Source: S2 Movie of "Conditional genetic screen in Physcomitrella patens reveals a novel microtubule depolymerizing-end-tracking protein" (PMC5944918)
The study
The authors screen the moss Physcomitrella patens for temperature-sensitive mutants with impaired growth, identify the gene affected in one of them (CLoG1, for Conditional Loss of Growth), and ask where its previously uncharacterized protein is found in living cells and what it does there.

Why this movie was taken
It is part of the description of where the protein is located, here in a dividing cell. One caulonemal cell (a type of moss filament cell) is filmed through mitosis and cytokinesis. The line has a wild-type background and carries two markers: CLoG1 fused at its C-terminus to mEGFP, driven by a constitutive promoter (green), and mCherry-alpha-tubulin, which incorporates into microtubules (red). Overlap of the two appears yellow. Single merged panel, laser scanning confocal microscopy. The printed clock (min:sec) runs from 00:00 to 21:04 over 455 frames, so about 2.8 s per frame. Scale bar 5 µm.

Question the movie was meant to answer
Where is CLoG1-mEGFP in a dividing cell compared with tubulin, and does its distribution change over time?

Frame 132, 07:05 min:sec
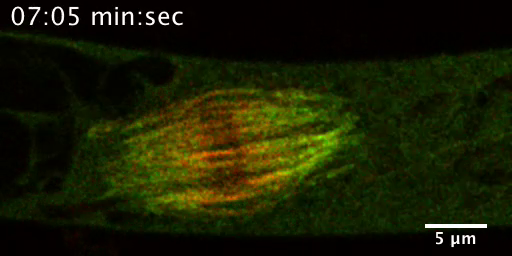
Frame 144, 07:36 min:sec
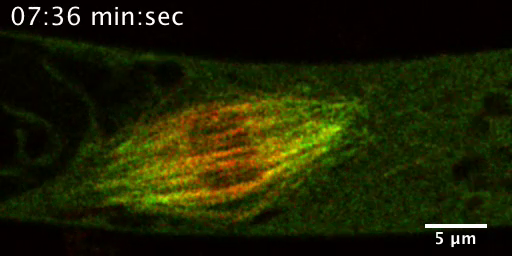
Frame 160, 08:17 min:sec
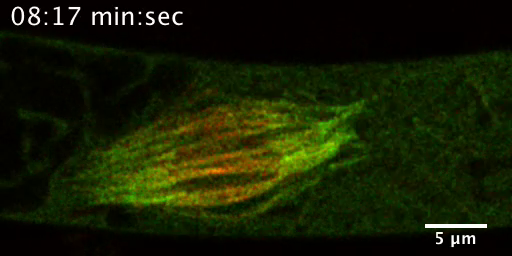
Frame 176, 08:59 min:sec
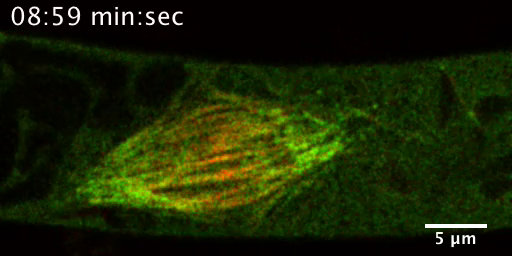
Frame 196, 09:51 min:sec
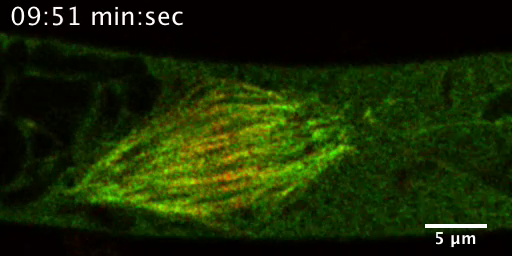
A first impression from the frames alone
CLoG1 reaches an abrupt edge on shortening half-spindle fibres, although the same fibres were CLoG1-poor beside the plate in metaphase. Seen: in metaphase the CLoG1-to-tubulin balance falls gradually toward the chromosome line, and bundles ending at the line are tubulin-dominated there. By 07:36-08:41 the fibres are CLoG1-rich almost up to a sharp edge that moves poleward as the interzone opens. Inference: if kinetochore fibres were shortened only by poleward flux and loss at the pole, their CLoG1-poor plus-end segments should survive and move poleward. A CLoG1-rich edge fits either removal of those segments from the chromosome end or loading of CLoG1 onto shortening fibres. The notes recall another movie of this line with CLoG1 at the end of a shrinking interphase microtubule, so a role on depolymerising kinetochore fibres is worth testing. Overlying CLoG1-poor interzonal fibres could exaggerate the edge.

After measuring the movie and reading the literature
CLoG1-rich fibre edge follows separating chromosomes in moss
In the one dividing moss cell filmed, shortening spindle fibres end in a CLoG1-rich border that moves toward the pole, but the fibre ends become richer only about 40 seconds after separation begins, and late on they are roughly as rich as the older pole-biased gradient predicts.

The evidence is one overexpressing cell, without a kinetochore marker or marked tubulin; no other opened movie shows mitosis (0 of 3). What moves the border is therefore untested.

In anaphase, fibres joining chromosomes to the poles shorten. The first reader saw that CLoG1, poor beside the chromosomes in metaphase, reaches a sharp edge on those fibres in anaphase, and suggested loss of, or loading at, their chromosome ends.

The edge is real. In green alone it recedes smoothly on both half-spindles, at 2.3-3.2 µm/min on the right and 1.6-1.9 on the left. In 18 of 18 lanes the fibre side has more CLoG1 per tubulin than the interzone side, though alignment favours a step.

Two parts of the description do not hold. First, the ends are not enriched from the start: during frames 131-146 the edge moves but its ratio stays at the metaphase value on both sides, and only then climbs to about 1.4 (right) and 1.2 (left). Frame-by-frame contrast scaling could hide a small early rise. Second, metaphase fibres aligned the same way already show a step of similar fold size; in anaphase the tubulin step fades while the CLoG1 step persists. The interzone ratio rises too.

From frame 155 the edge ratio is close to the metaphase ratio at the same distance from the spindle centre, as if the ends had moved up an existing gradient. Earlier that prediction is too high, so the gradient is not simply stationary. No lane of 18 shows a CLoG1 peak at the edge, unlike shrinking interphase ends, although overlying interzonal fibres could hide a small one.

Flux with CLoG1 fixed to the lattice fits the first 16 anaphase frames and fails afterwards. That does not establish chromosome-end shortening. If tubulin already flows poleward in metaphase, CLoG1 must be loading onto moving lattice, and the same loading would enrich the ends with a lag. Plant spindles do flux, and in tobacco flux apparently explains anaphase A alone.

The source paper reports the anaphase pole bias, attributes it to depolymerisation at the poles, and prints the edge in Fig 6C without describing it; S7 Fig adds two pole-biased stills. What remains new is small: the border's speed, the delayed enrichment and the lack of an end peak. Photoactivated tubulin with a kinetochore marker would decide which fibre end shortens.

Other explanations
1. Removal of CLoG1-poor segments at the chromosome end (about 20%). For: later edge ratio resembles a trimmed gradient; CLoG1 sits at shrinking plus ends in interphase. Against: at 131-146 the edge recedes with no rise in ratio; not separable from loading without marked tubulin.
2. Specific CLoG1 tracking at shrinking kinetochore ends (about 10%). For: dG/dR across the edge rises from 1.3-1.7 (left up to 2.4) to 2.4-4.5. Against: end peak in 0 of 18 lanes, whereas S4 shrinking-end spots reach 1.3-1.7 and mostly 0.2-0.9 farther along. Weak point: overlying interzonal fibres dilute most near the edge and could hide a modest peak; dG/dR includes cytosolic CLoG1 excluded by chromosomes.
3. Overlay, chromosome exclusion or per-frame processing (about 15%). For: channels filtered differently and each frame normalised; cytosol ratio moves 1.76-2.20; interzone ratio rises too. Against: the edge is in green alone and moves smoothly on both sides; the rise on the fibre side is 1.5-1.6 fold.
4. Poleward flux with CLoG1 fixed to the lattice throughout (about 5%). For: fits 131-146 on both sides. Against: fails from 155 on both sides (RMSE 0.32-0.56).

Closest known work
Nearest: PMC5944918 (source, opened): same cell and pole bias, and the border visible in Fig 6C. Left as new: the border's speed, the delayed rise of CLoG1 at the receding ends, and the absence of an end peak, in one cell.
PMC5372008 (passages opened): anaphase A by plus-end loss, flux or both; flux apparently sole in tobacco; no CLoG1 in those passages.
PMC5371999 (passages opened): flux in plant spindles; kinetochore microtubules depolymerise in anaphase; no HURP-like protein identified in plants.
PMC9380777 (passages opened): Arabidopsis ATK1/ATK5 largely overlap spindle microtubules unless stressed; no moving border in those passages.
PMC12708537 (passages opened): moss LACH lost at anaphase onset, SpinMi at midzone; no CLoG1 hit.
PMC9072379 (abstract opening only): moss TPX2 and spindle motility.

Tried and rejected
A strictly stationary gradient, my first reading: fails at 131-146 and dips at ±30 px. Sharper ratio step in anaphase: not clear. End peak: 0 of 18 lanes, with S4 spots as visible positive control. Normalisation as sole cause: too small for the later rise, but it can blur the early windows. Duplicates and saturation. Repeat in S1, S4, S5: no mitosis. Single wedge lanes: step in frames 166 and 172 but none in 148; the frame-136 lane missed the interzone border and was not used.

